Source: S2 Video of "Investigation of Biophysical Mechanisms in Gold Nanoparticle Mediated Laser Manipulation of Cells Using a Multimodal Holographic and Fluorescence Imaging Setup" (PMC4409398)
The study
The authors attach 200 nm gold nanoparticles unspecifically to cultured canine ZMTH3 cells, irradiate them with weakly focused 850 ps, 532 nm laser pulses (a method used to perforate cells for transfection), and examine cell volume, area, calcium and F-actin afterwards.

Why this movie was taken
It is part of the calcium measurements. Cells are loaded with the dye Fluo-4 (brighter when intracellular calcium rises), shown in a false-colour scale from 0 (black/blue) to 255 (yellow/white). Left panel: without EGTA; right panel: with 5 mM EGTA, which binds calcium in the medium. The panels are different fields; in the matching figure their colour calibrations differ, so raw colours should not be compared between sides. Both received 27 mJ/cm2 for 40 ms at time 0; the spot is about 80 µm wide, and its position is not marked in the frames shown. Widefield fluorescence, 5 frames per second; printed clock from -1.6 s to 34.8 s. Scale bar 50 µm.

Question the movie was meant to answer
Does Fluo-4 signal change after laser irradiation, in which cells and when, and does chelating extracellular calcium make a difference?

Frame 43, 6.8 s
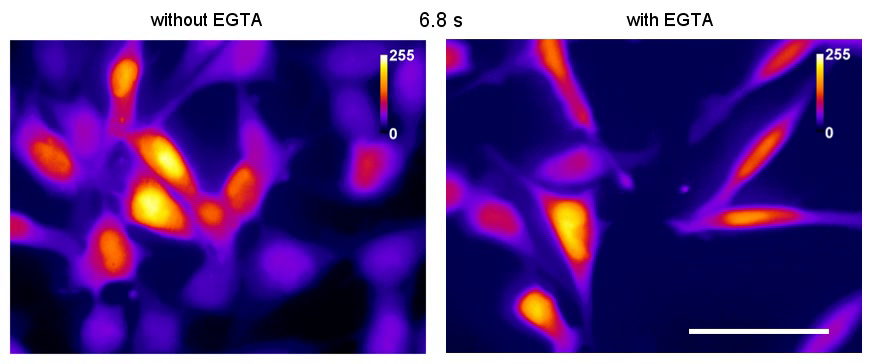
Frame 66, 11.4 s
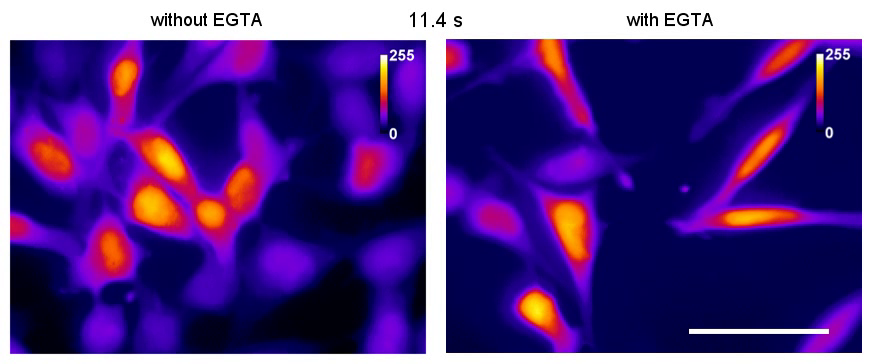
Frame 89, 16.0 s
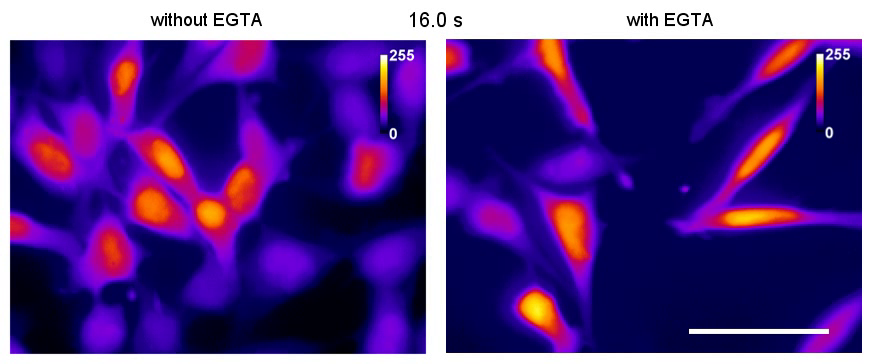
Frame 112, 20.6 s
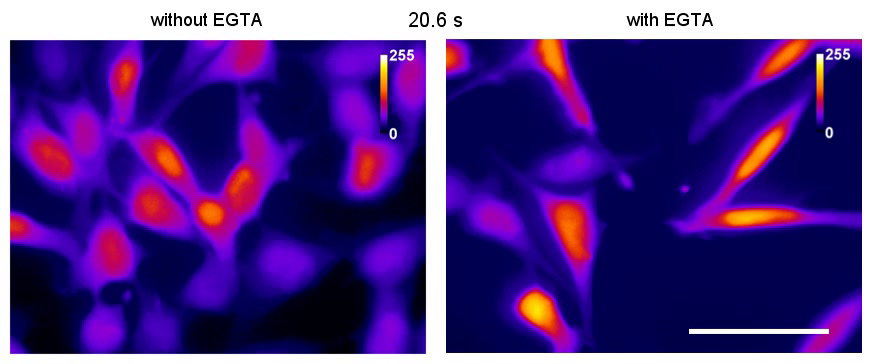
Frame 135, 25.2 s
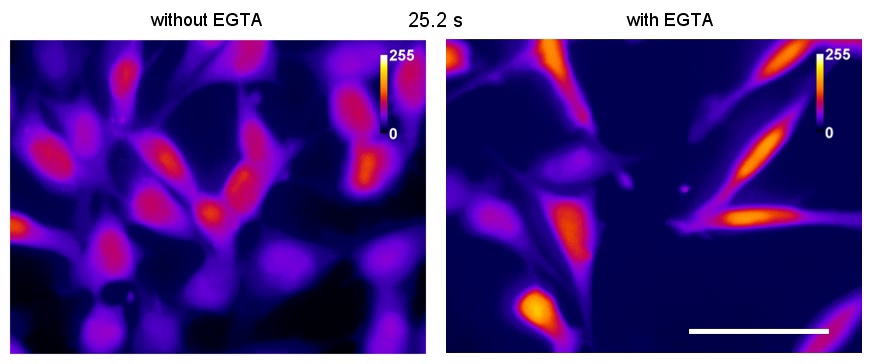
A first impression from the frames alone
A touching neighbour makes a second, delayed calcium rise while the hardest-hit pair falls. Seen: it rises modestly after the pulses, nearly levels, climbs again from about 8 s to a peak near 15 s, and becomes brighter than the pair, then decays. Bleaching, lamp or focus changes common to the field cannot give opposite trends in touching cells. Inference: calcium or IP3 passing through junctions, ATP from the leaking pair, or the cell's own delayed store release.

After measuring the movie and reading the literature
Laser-hit cell brightens again ten seconds later
After a laser pulse hit a patch of cells, one cell beside the two strongest responders showed a modest calcium-dye rise, paused, then rose again about ten seconds later; what caused the second rise, a signal from other cells or the cell's own stores, was not tested.

What could not be tested comes first. The movie has no junction, ATP-receptor or store blocker, and no unirradiated calcium recording. The one causal test available, whether delay grows with distance, fails for the 8 late-rising cells without an early response (rho 0.20, 0.14 and -0.07 for three timing measures). The cause of the second rise is therefore open.

The observation itself is solid. In the field without EGTA, two central cells climb to about 230 and 243 of 255 within 3-4 s and then only fall. A cell beside them goes from 69 to 87 at 0.2 s, slows near 125 at 5 s, then accelerates: half-rise 10 s, peak 171 at about 14.4 s. It becomes brighter than the lower cell at 12.4 s and the upper at 14.2 s, and ends at 88. Drift is at most 0.05 px. Stray light near the pair levels or falls while this cell brightens, and removing a share of the pair's light enlarges the rise.

The 'neighbour' is not a bystander: it lies about 22 µm from the centre of the light patch. The paper's S1 Fig shows that at this dose cells within one spot take up propidium iodide very unevenly, so it may simply have been weakly hit; its first step could also be a fast signal from the pair.

The pattern is a minority one. Of 9 early responders, 3 have a second rise of at least 40% of baseline (two clear, one slow); 6 do not. Of 10 cells without an early response, 8 rise later by at least 20%. That favours a delayed signal between cells, the wave the paper describes, at about 55%. Against it, the biggest late rises are 73-95 µm away while nearer cells rise little, and equally close cells show nothing. Delayed store release inside the cell is a serious rival (about 35%).

With EGTA, 0 of 3 strong early responders rise again, too few and in a different field to blame outside calcium. The other two movies carry no calcium signal.

The source paper reports a delayed wave in adjacent cells and proposes IP3 or ATP, but plots averages of one selected cell per area over 18 s. The brightness reversal is visible in Fig 6a without comment. Junction- and ATP-dependent spread is published for astrocytes and endothelium. What remains new is a two-step trace in a few already-responding cells of one field: real, modest, of a known kind.

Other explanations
1. The cell's own delayed store release after mild damage (about 35%). For: it was in the light; the rise is uniform and accelerating; 6 of 9 early responders do not follow; no distance order. Against: 8 of 10 cells without an early response also rise late, so delay does not need a direct early response. Not excluded.
2. Junctional IP3/calcium versus ATP from leaking cells: sub-cases of the best guess, not separable here. The lack of distance order fits a simple single-source diffusion poorly.
3. Spontaneous activity (about 5%): baseline is only 1.6 s and no unirradiated dish was recorded in this movie.
4. Dye transfer from the pair (about 2%): the neighbour returns to 88, near its 69 baseline, as a calcium transient would.
5. Blur or overlap (below 2%): haze levels or falls while the neighbour rises; subtraction enlarges the rise.
6. Drift, focus, bleaching, lamp, display scale (below 2%): drift <=0.05 px; adjacent cells move in opposite directions at once.

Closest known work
Nearest: PMC4409398 (source, opened): same movie, reports a delayed wave in adjacent cells and the same two carriers. Left as new: only the two-step trace in cells that had already responded (3 of 9, 2 clear), without a tested cause.

PMC5640625 (opened): touched astrocytes; proximal spread needs gap junctions, wider transient spread also needs purinergic signalling; 9-23 µm/s. Same: a stimulated cell drives neighbours. Differs: cell type, stimulus, speed; no two-step trace in a co-stimulated cell in the part read.

PMC13738708 (opened, only abstract-length text): endothelial laser injury; first ring carbenoxolone-sensitive, beyond it ATP/IP3. Differs: one injured cell, no gold.

PMC8058710 (passages): porated cells respond fast and strongly, non-porated slower and milder; cites ATP-mediated spread. Differs: isolated HEK293T cells.

PMC8476025 (passages): immediate influx in torn cells, spread by junctions, later protease/GPCR signalling. Differs: fly epithelium.

PMC5917034 (passages): gold-particle laser calcium stress in neuronal cells; passages found show no second rise in neighbours.

PMC3629559, PMC10547170: abstracts in search lists only.

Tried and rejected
Pair glare as the source (haze points, subtraction, non-negative fit): rejected. Overlap for the second two-step cell: rejected. Drift: none. Entry side or front inside the neighbour: none resolved. Single-source distance-delay law: not supported among cells without an early response (rho -0.07 to 0.20); weak in the mixed set. Two-step traces with EGTA: 0 of 3, too few and a different field, so no conclusion about outside calcium. My first EGTA regions were misplaced; a check replaces them.

